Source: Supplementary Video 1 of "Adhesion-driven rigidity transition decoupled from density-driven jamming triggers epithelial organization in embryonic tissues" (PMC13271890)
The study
The authors alter cell density and cell-cell adhesion separately in the early zebrafish blastoderm, a mass of deep cells in interstitial fluid, covered by an epithelial layer (EVL) and sitting on a yolk cell. They then measure tissue mechanics and organization.

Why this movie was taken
It tests opto-zGrad, a light-activated tool with a GFP-targeting nanobody, designed to send citrine-tagged α-catenin (an adherens junction component) for degradation. Both embryos are homozygous Gt(ctnna-citrine)ct3a, live during epiboly. Left, labelled "wildtype": no opto-zGrad. Right: opto-zGrad mRNA injected. Green: α-catenin-citrine, marking membranes. Grey/white: dextran-647 in interstitial fluid. Magenta: H2A-BFP, nuclei. Confocal imaging; the 488-nm light that images citrine also activates the tool. Most experiments also had blue light before imaging, so 0 min may not be a pre-light state. Frames 2.79 min apart; printed clock 0 to 153 min. Scale bar 50 µm.

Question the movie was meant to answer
How do the α-catenin signal, the cells and the fluid between them compare over time with and without opto-zGrad, and does anything else about the embryo differ?

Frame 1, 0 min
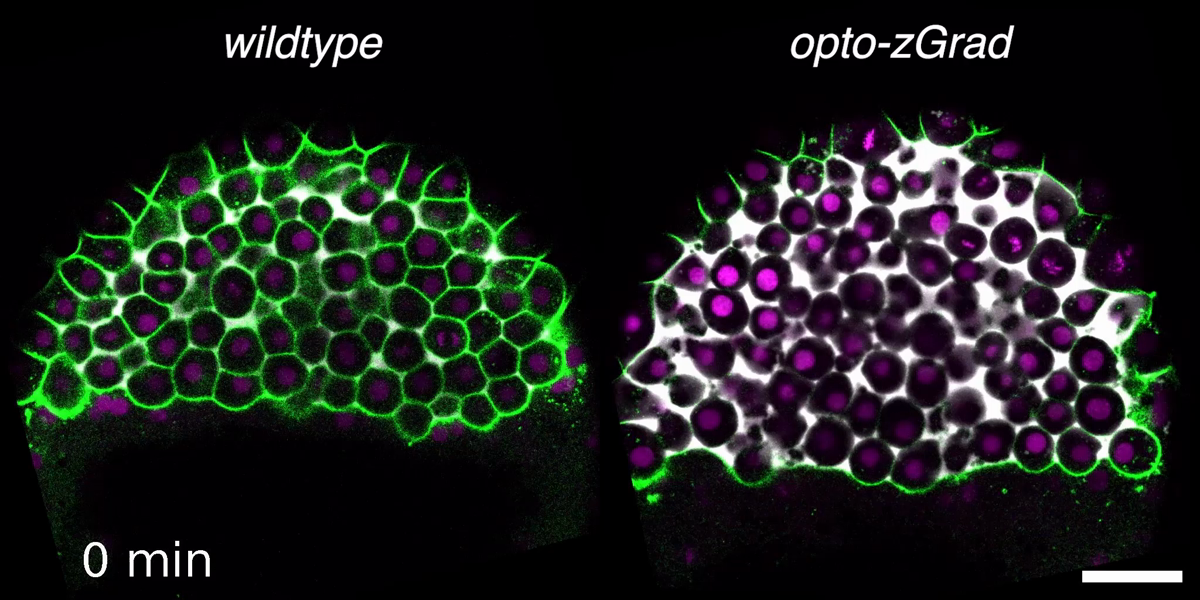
In the early zebrafish blastoderm, deep cells sit in interstitial fluid between the covering EVL and the yolk cell. Cadherins hold neighbouring cells together, and α-catenin links the cadherin–catenin complex to actin. From other work, cadherins lower the tension where cells touch, so the contact expands, and the actin link lets it resist pulling forces (PMC3722483); adhesion therefore helps set how tightly the tissue packs. Opto-zGrad is meant to remove tagged α-catenin, and because both embryos are homozygous for the citrine allele, little untagged protein should be left to compensate. With zGrad itself, depleting this same fusion protein made blastoderm cells detach (PMC6384026).

The two tissues already differ at 0 min. In the wildtype, α-catenin-citrine lines nearly every deep-cell contact; the cells are flattened against one another into polygons, and dextran is confined mainly to small pockets where several cells meet. In the opto-zGrad embryo, deep cells have almost no membrane citrine, are mostly rounded, and are separated by broad, connected fluid spaces. Some still touch. Condensed chromosomes in several of its cells indicate that division continues.

The loss is not uniform: α-catenin persists at EVL borders and along the yolk interface, perhaps because those pools are more stable or less exposed to the tool. Earlier blue light, or some activity without light, probably explains the early phenotype, so this frame cannot show when deep-cell depletion began.

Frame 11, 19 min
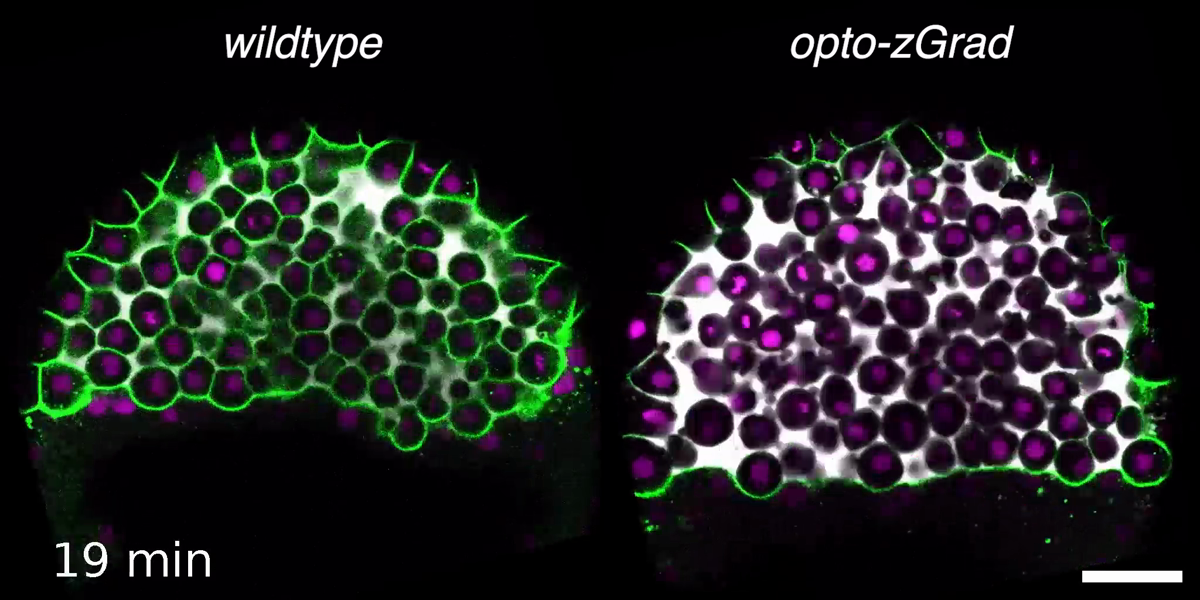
The wildtype blastoderm loosens over this interval without losing its adhesion machinery. Deep cells round up locally and dextran-filled pockets widen: one beneath the EVL grows from the first minutes and keeps growing to 19 min, while a second, toward the yolk, opens by 8–11 min and then partly closes. α-Catenin-citrine still lines most contacts, so some fluid gaps are part of normal tissue behaviour. In other work, rounding during the last nearly synchronous divisions reduces deep-cell contacts before doming (PMC8055543); that may contribute here, although fluid redistribution or cells moving through the optical plane could too.

Deep cells in the opto-zGrad embryo keep dividing despite the missing junctional α-catenin. Large interphase nuclei condense into mitotic figures by about 8–13 min, and by 19 min smaller cells, probably daughters, occupy some of those places. They stay rounded in connected fluid, with no sign of rebuilding broad contacts or membrane citrine. Division therefore subdivides this tissue without compacting it. Meanwhile its EVL borders begin to dim, losing about a third of their citrine compared with roughly a tenth in the wildtype, so degradation of that pool is probably still under way.

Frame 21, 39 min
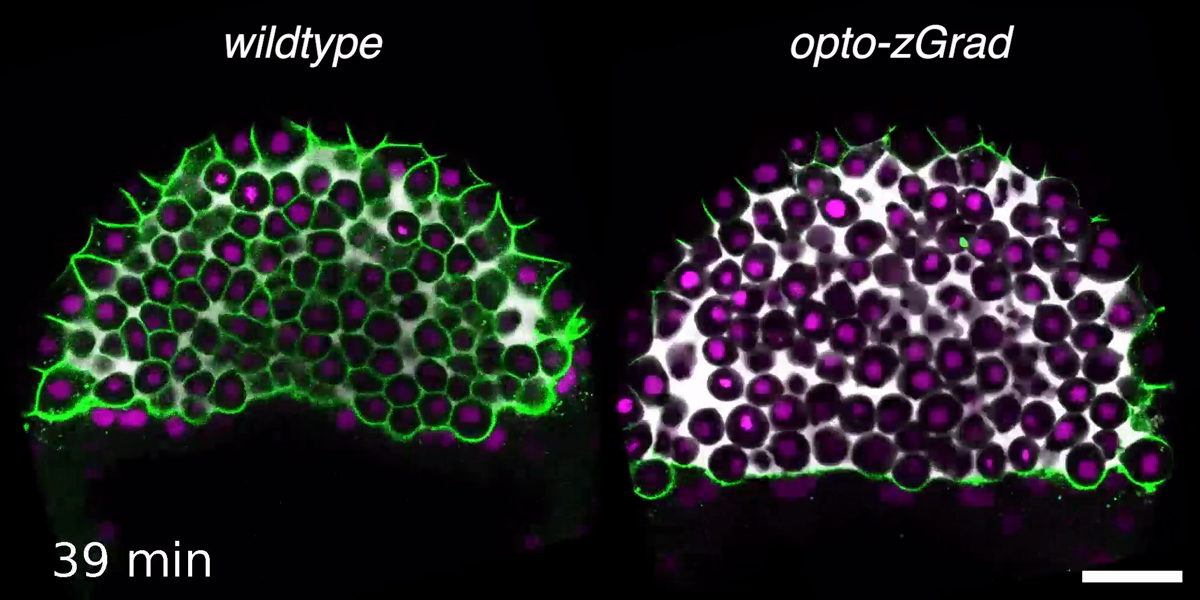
The wildtype blastoderm partly closes its gaps again after about 25 min, so the earlier loosening was local and reversible. The broad dextran pocket beneath the top of the EVL shrinks, and many central deep cells press into polygons with α-catenin-citrine along their contacts. New pockets open near both margins between about 22 and 31 min and persist, so fluid is probably being redistributed as cells rearrange, although cells moving through the plane could contribute.

Opto-zGrad deep cells show no such recovery. Chromosomes align and separate in one cell by 25 min, so the spindle works without visible junctional α-catenin, yet cells remain round in connected fluid. Intact α-catenin is probably needed to turn chance touching into stable, broad contacts. A citrine speck that comes in and out of view among the upper deep cells may be an aggregate or debris; it is not a rebuilt junction. EVL borders keep dimming and hold about half their starting citrine by 33–39 min.

The wildtype yolk bulges into its blastoderm, whereas the opto-zGrad interface stays nearly flat beneath a thicker tissue. This could reflect impaired doming, but stage or optical plane may also differ.

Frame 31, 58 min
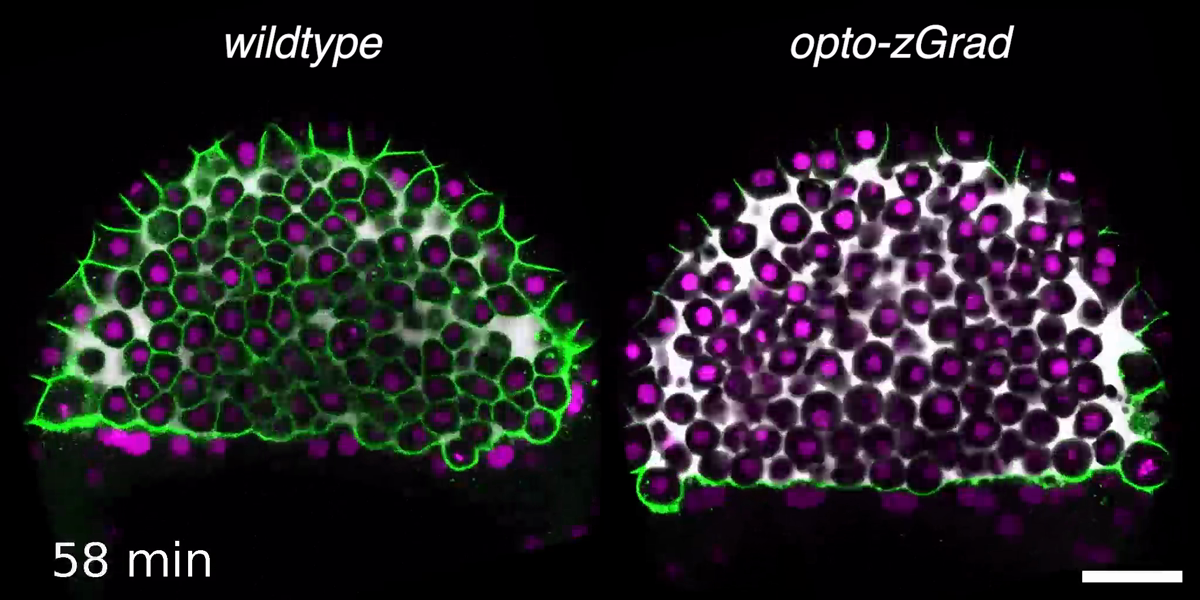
The wildtype blastoderm keeps shifting fluid while staying joined. Dextran pockets beneath the EVL persist at both margins and new gaps open among the inner deep cells by 58 min, yet α-catenin-citrine still outlines most of the cells bordering them. Intact junctions evidently allow local loosening: fluid can collect where contacts give way while neighbouring contacts hold. One upper deep cell divides by 44 min, and its daughters stay within the bonded tissue.

Opto-zGrad deep cells remain round and without membrane citrine, shifting past one another without forming lasting broad contacts. A larger fluid space opens beneath one side of the EVL by 53–58 min, probably because weakly attached cells are easily displaced, though cells leaving the plane could also contribute. Citrine persists along the yolk interface, but EVL borders thin to about a quarter of their starting signal by 55–58 min, against about three quarters in the wildtype. Bleaching alone is therefore unlikely to explain the loss.

The wildtype yolk interface flattens by about 50 min, so the earlier contrast in yolk shape is not good evidence for impaired doming; stage, plane or embryo tilt could explain it. Rows of yolk syncytial nuclei brighten beneath the interface in both embryos, so this layer keeps developing without deep-cell junctions above it.

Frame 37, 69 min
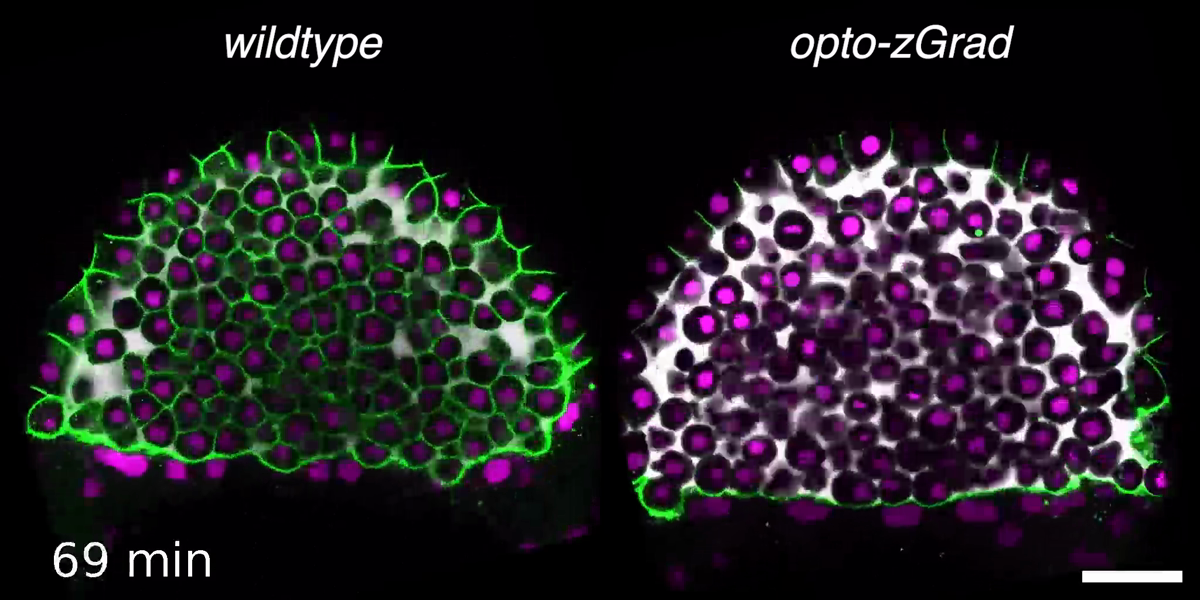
Division continues in the opto-zGrad embryo, including in a cell with no visible junctional α-catenin: a large deep cell beneath the EVL loses its distinct nucleus and forms a metaphase plate by 67–69 min. A rounded cell in the corner between EVL and yolk also divides, with condensed chromosomes at 58 min, two separated chromatin masses by 67 min and two smaller cells by 69 min. It sits in a cup of citrine-rich membrane, probably yolk-cell or EVL membrane, so it is not a typical depleted deep cell. Deep cells elsewhere stay round, and the lone citrine speck in one of them is not a restored junction. EVL borders are now down to about a sixth of their starting citrine, yet the EVL still forms the outer boundary of the dextran-filled space.

Fluid keeps moving in both embryos. Deep cells partly refill the opto-zGrad space that opened earlier along the side EVL, so that gap was a reversible shift of loose cells and fluid. In the wildtype, one marginal pocket shrinks while another opens beneath the upper EVL by 69 min. Most of its core stays polygonal and citrine-lined, although a gap near the marginal pocket remains open, so junctions probably favour peripheral gaps without excluding inner ones. Its blastoderm deepens by about 20 µm in this section, and the yolk interface now bows slightly toward the yolk, further weakening any inference about doming from this view.

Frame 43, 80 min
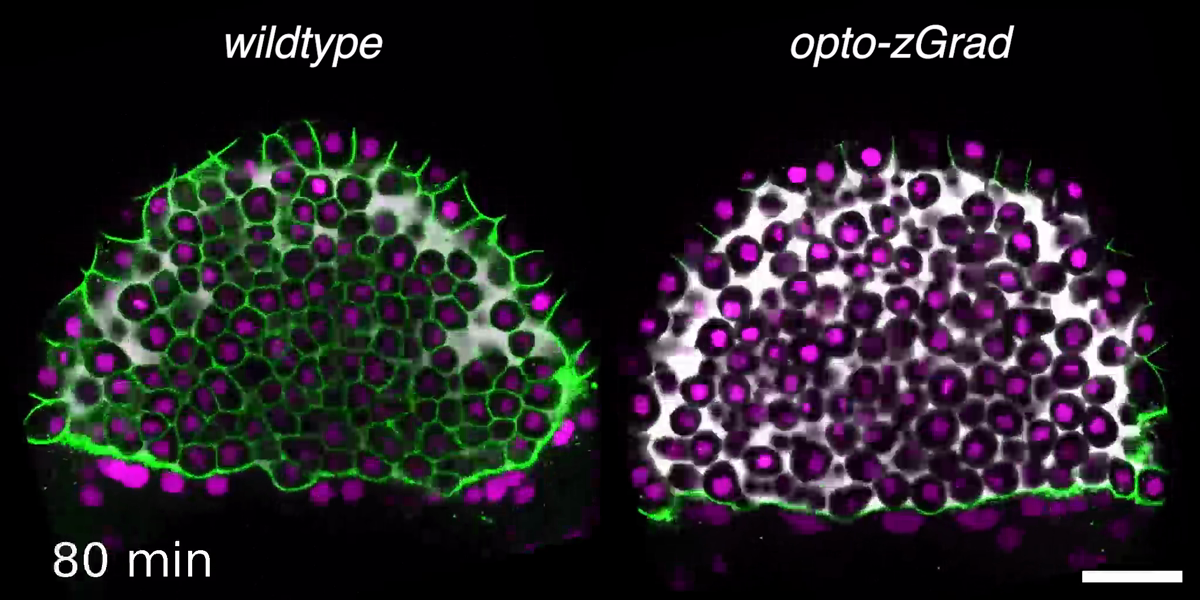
The wildtype blastoderm loosens at its periphery while its core stays bonded. Between 69 and 80 min, fluid pockets beneath the EVL widen and partly join along one flank, and the deep cells bordering them round up. These cells show little α-catenin-citrine on their fluid-facing surfaces, whereas polygonal core cells keep continuous citrine-lined contacts. This fits α-catenin concentrating where cadherins bind between neighbours, so local loss of citrine here probably reflects separation rather than degradation. Lower adhesion, fluid redistribution or cell movement through the plane could all open the pockets.

Opto-zGrad deep cells rearrange without compacting. They stay round in connected fluid that still runs beneath the EVL and between inner cells. In one upper deep cell, chromosomes align by 72–75 min and separate by 78 min, further evidence that division continues. Deep cells within the tissue recover no membrane citrine. The exception is in the corner beside the yolk, where citrine fills the boundary between the two new cells by 78 min. That may be a junction between unusually placed cells or a fold of the citrine-rich yolk-cell membrane. The yolk-interface signal persists, while the EVL borders are reduced to thin remnants.

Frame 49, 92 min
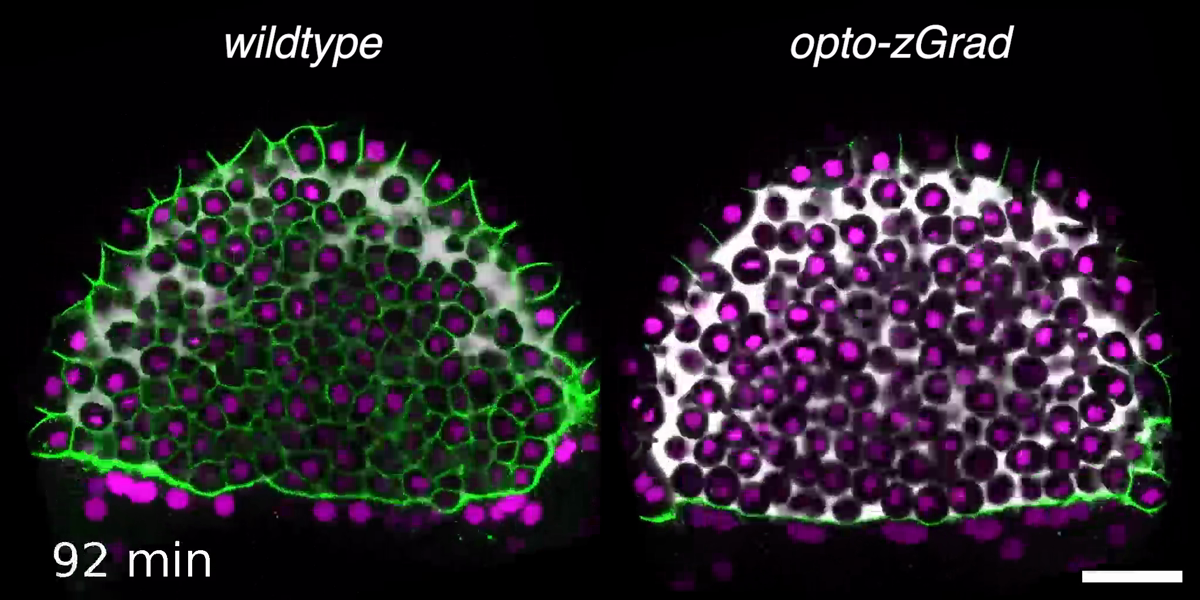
The wildtype blastoderm loosens further, now on both flanks and several cell layers deep. On the flank opposite the joined pockets, dextran had filled only the lower part; it now spreads upward beneath the EVL into tissue that was still well packed at 80 min, and upper deep cells round up and lose citrine-lined contacts, while the lower core stays polygonal. The earlier idea that junctions favour peripheral gaps therefore holds only partly. Mitotic rounding probably contributes: rounded cells with condensed chromosomes border pockets on both flanks by 80–89 min, with smaller cells, probably daughters, in their places by 92 min. Many rounded neighbours are not in mitosis, however, so a wider drop in adhesion, fluid redistribution or movement through the plane is also plausible.

Opto-zGrad deep cells remain loose and lack membrane citrine. One flank cell has condensed chromosomes by 80–83 min and separates them by 89 min. Fluid still runs throughout the tissue, so the wildtype's upper layers now resemble it more in packing, but not in retained EVL and core α-catenin.

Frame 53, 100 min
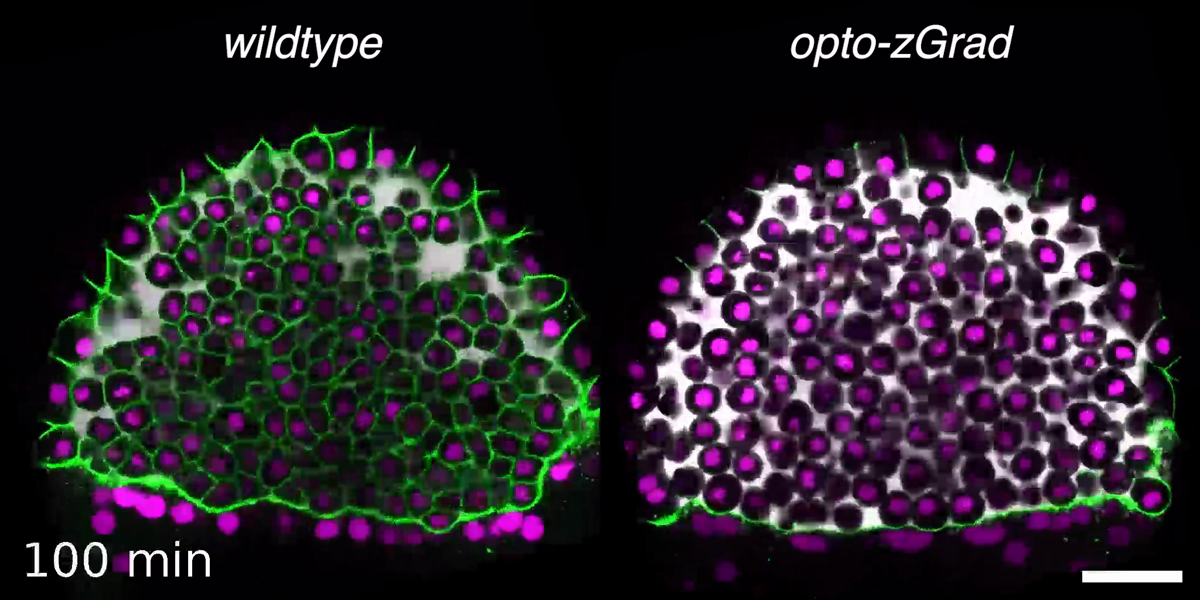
The wildtype blastoderm rebonds its upper layers, so the widespread loosening at 92 min was reversible rather than a continuing drop in adhesion. Between 94 and 100 min, deep cells beneath the animal EVL press back into polygons, and α-catenin-citrine again outlines many of their contacts. As small gaps close, dextran remains in fewer, sharper pockets along the flanks and beneath one part of the upper EVL. Re-expanding contacts probably squeeze fluid into places where neighbours have already separated, though cells and fluid moving through the plane could contribute. Completion of some divisions may also help, by ending mitotic rounding.

Opto-zGrad deep cells do not recompact. One upper flank cell aligns its chromosomes at 92–94 min, separates them by 97 min, and two cells occupy its place by 100 min. They stay rounded in connected fluid, without membrane citrine. Finishing mitosis alone is therefore not enough to restore packing; intact α-catenin is probably needed too.

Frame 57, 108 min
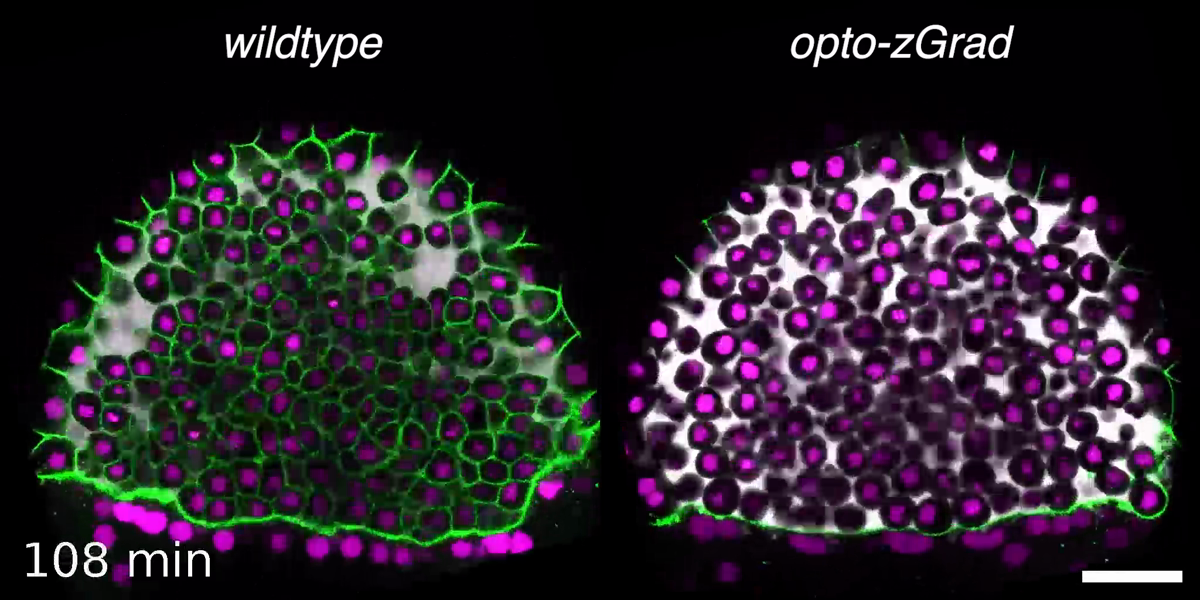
The wildtype blastoderm continues to tighten from within while its fluid stays in a few long-lived peripheral pockets. A gap among the inner upper cells closes between 100 and 108 min, and smaller polygonal cells with continuous α-catenin-citrine outlines fill the core. The flank pocket and the one beneath the upper EVL remain, and a deep cell occupies part of another space nearby. Fluid probably leaves small gaps as contacts re-expand and persists in larger ones, although movement through the plane could contribute.

Opto-zGrad deep cells change neighbours without recovering citrine-lined contacts. A fluid space widens near the yolk margin by 106–108 min, where EVL and yolk-interface citrine persists. Most cells remain rounded, but several beneath the EVL become elongated or tapered. They are therefore not simply inert spheres: they may protrude or crawl without strong cell-cell adhesion, or be deformed by their neighbours. These brief shape changes do not pack the tissue, consistent with a need for α-catenin to stabilize contacts.

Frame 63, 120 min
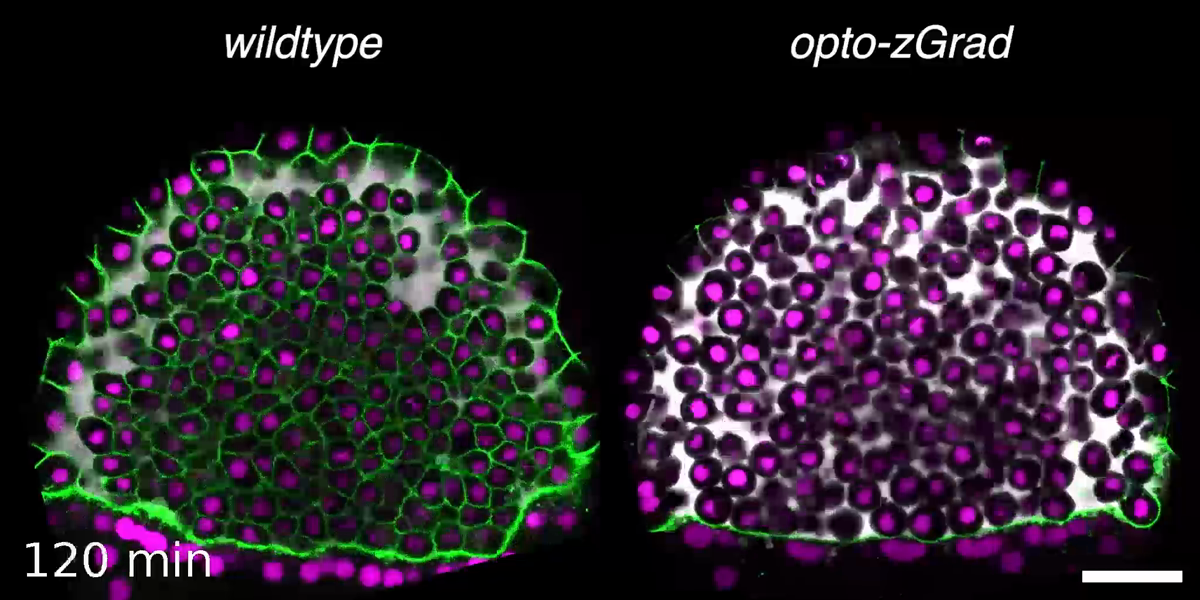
The wildtype blastoderm is separating into a bonded core and a fluid-rich layer beneath the EVL. Between 111 and 120 min, pockets that had been separate extend under the animal EVL and partly join along one flank. The large pocket on the opposite flank, which reaches inward between deep cells, also connects with this layer rather than closing. Deep cells facing the fluid are rounder, with little α-catenin-citrine on their free surfaces, whereas the core keeps its polygonal, citrine-lined contacts. The pockets are thus less isolated than they seemed at 108 min. Strong contacts probably exclude fluid from the core, leaving it to collect where deep cells detach from the EVL; active fluid transport or movement through the plane could also contribute.

Opto-zGrad deep cells show no such sorting: rounded cells and fluid stay intermixed as cells exchange neighbours. Two cells in the covering layer, probably EVL, divide: one aligns its chromosomes by 111–114 min and separates them by 117 min, and the other does so at 117 and 120 min. Cell division therefore continues in the EVL too, although its borders now carry only faint, patchy citrine.

